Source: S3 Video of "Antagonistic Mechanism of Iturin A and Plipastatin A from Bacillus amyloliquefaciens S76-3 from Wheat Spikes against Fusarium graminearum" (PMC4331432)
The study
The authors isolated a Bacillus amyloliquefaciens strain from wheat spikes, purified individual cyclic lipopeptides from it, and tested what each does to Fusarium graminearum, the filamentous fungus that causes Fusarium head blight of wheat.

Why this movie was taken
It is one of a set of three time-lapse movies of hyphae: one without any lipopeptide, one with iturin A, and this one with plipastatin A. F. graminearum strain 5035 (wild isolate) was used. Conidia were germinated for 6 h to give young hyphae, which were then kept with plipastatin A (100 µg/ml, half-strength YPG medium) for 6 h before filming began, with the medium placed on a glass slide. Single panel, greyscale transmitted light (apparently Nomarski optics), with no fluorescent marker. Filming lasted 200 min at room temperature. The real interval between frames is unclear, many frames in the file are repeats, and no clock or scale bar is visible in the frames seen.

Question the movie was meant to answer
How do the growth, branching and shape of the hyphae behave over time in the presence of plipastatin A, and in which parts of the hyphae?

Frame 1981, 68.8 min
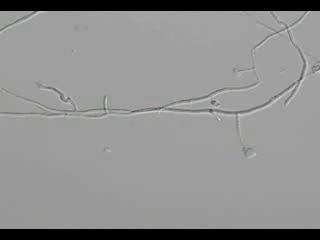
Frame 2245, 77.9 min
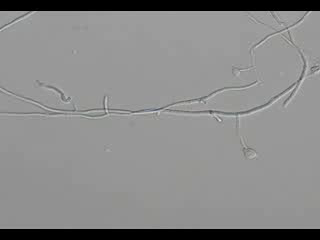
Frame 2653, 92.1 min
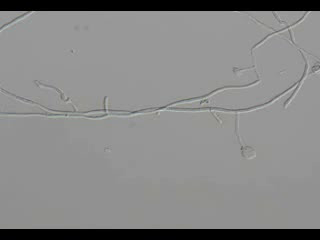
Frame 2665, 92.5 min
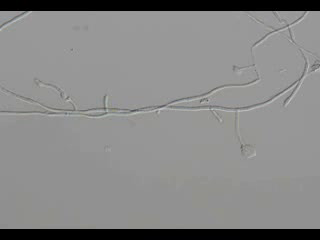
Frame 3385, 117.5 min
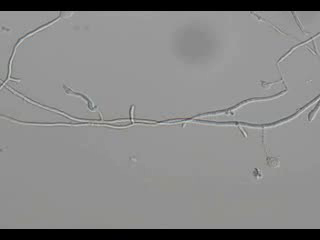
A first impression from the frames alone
A bulb keeps inflating for about 40 min on a stalk that has already gone thin and pale. Seen: the stalk is pale and narrower than its parent by about 68 min, yet the bulb grows from roughly 2.5 to about 4 hyphal widths by 109 min without bursting. This is the opposite order from the first bulb, which shrank as its compartment thinned. Simple geometry (inference): a sphere four widths across holds several times the volume of a stalk roughly nine widths long, so the stalk's contents alone cannot fill it. Water uptake, vacuole expansion or supply from the parent is needed. Possible explanations are a new partition or plug isolating a turgid bulb, colloid-osmotic swelling of a partly permeabilised protoplast, or flow of parent cytoplasm through a narrowed stalk.

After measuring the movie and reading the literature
Poisoned fungal branch tip balloons while stalk fades
In one side branch of a wheat-blight fungus treated with a bacterial antifungal, the tip slowly ballooned while its stalk faded but hardly narrowed; the swelling fits what is already known for this class of compound.

No test of cause is possible on this file: there is no membrane, vacuole or septum marker and no osmotic control. What follows separates what was seen from what is inferred.

Seen: one side branch of Fusarium graminearum under plipastatin A ballooned at its tip. From 69 to 109 min its rim diameter rose from 9.0 to 12.5 pixels (Spearman 0.95 over 20 frames, retained with focus covariates). A second, noisier method agrees in direction. That is about 2.4 to 2.8 hyphal widths at the peak, not four.

Seen: its stalk became pale gradually. In 57 frames matched for the parent's contrast, the stalk's relative contrast fell from 0.65 at 50-60 min to 0.33 at 105-115 min. The 'thin' part of the claim largely fails. Stalk width went from 5.1 to 4.6 pixels, beside a parent of 5.0 to 5.5 that also measured slightly narrower over time. Apparent thinness is strongly focus-dependent in the neighbouring branch.

Against generality: of four laterals watched inflating in this movie, only this one had a lastingly faded stalk. The other three swelled without it. Against a simple dilution account: stalk contrast was nearly flat, 0.42 to 0.48, from 60 to 105 min while the bulb grew most, and the bulb's overall contrast did not fall.

After 109 min the bulb probably shrank to about 10.5 pixels and became granular; a stage shift and refocus then keep this uncertain.

Inferred: because the stalk barely narrowed, the bulb was not filled simply by emptying it, and net water entry is needed. The first reader's geometric argument does not hold, since at the measured size the bulb's volume roughly equals the stalk's. Water-driven swelling and vacuolation of a weakened tip is most likely. A sealed bulb beyond a leaking stalk, supply from the parent, and flattening against glass are not excluded.

The untreated and iturin movies showed no such bulb in sampled frames, but this is the only plipastatin movie. The source paper already describes swollen branch tips, enlarged vacuoles and damaged walls, and Figure 6 points an arrow at this bulb. S3 Fig shows only plated conidia. The nearest paper opened, PMC9557291, filmed fengycin-induced vesicle-like swellings enlarging until they burst in Sclerotinia; swelling is also reported in Alternaria and Magnaporthe. All that remains new is the timing of stalk fading in one branch.

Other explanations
1) Focus artefact. For 'thin': strong; the neighbour's stalk looks thin and beaded in one focus and normal in the other. For 'pale': came out against, since fading persists at matched parent contrast and polarity, though stalk and parent may lie at different depths. About 10% that focus explains all the fading. 
2) Stalk emptied or leaked independently while a turgid bulb sealed by a septum or plug went on swelling: no septum seen, but the near-flat stalk contrast during most bulb growth fits it. The dark dot at the neck was beside the tip by frame 501, before inflation, and looks external at frame 1451. About 20%; not excluded. 
3) Supply of cytoplasm from the parent: no flow seen; untested. About 10%. 
4) Flattening against glass instead of volume gain: untestable in one view. About 10%. 
5) Blur growing with time: diameter trend survives focus covariates; under 5% for the whole trend, but the last step, 12 to 12.5 px, and the later shrinkage could include focus.

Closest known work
PMC9557291 (opened at matching passages) is nearest: fengycins on Sclerotinia and Botrytis cause hyphal swelling and 10-14 µm vesicle-like structures; in a 5 h time-lapse of Sclerotinia, vacuoles swell, merge, and the structure bursts. Same: lipopeptide family, bulb-like swelling, slow course. Different: fungus, rupture rather than slight shrinkage, no stalk contrast. It calls swelling and vesicle-like structures characteristic of fengycin in many fungi. Left as new: only the timing of stalk fading against bulb growth in one F. graminearum branch. 
PMC9130778 (opened at passages): fengycin, swollen and vacuolated Alternaria. 
PMC6122000 (opened at passages): fengycin-swollen Magnaporthe hyphae. 
PMC6563212 (opened at passages): fengycin on F. graminearum; thin, twisted, ruptured hyphae, no bulb in the passages returned. 
PMC4331432 (source).

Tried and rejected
My first statement that stalk width had no trend was too strong: denser sampling shows a decline of about 10%, mostly shared with the parent. The gradient mask includes halo and often fails after 134 min. Rim fits before 68 min locked onto the neck; several after 119 min failed. Stalk measurement after 140 min locked onto the neighbouring lateral. The dark particle at 111 min was considered as ejected content; its origin cannot be told. Geometry rechecked: at 2.4 widths the bulb is about 7 cubic widths, the same as a stalk nine widths long; 'several times' needs the overestimated 4 widths. Generality rejected: the curled lateral, lower short lateral and right neighbour lateral all inflated after about 140 min without a lastingly pale stalk.

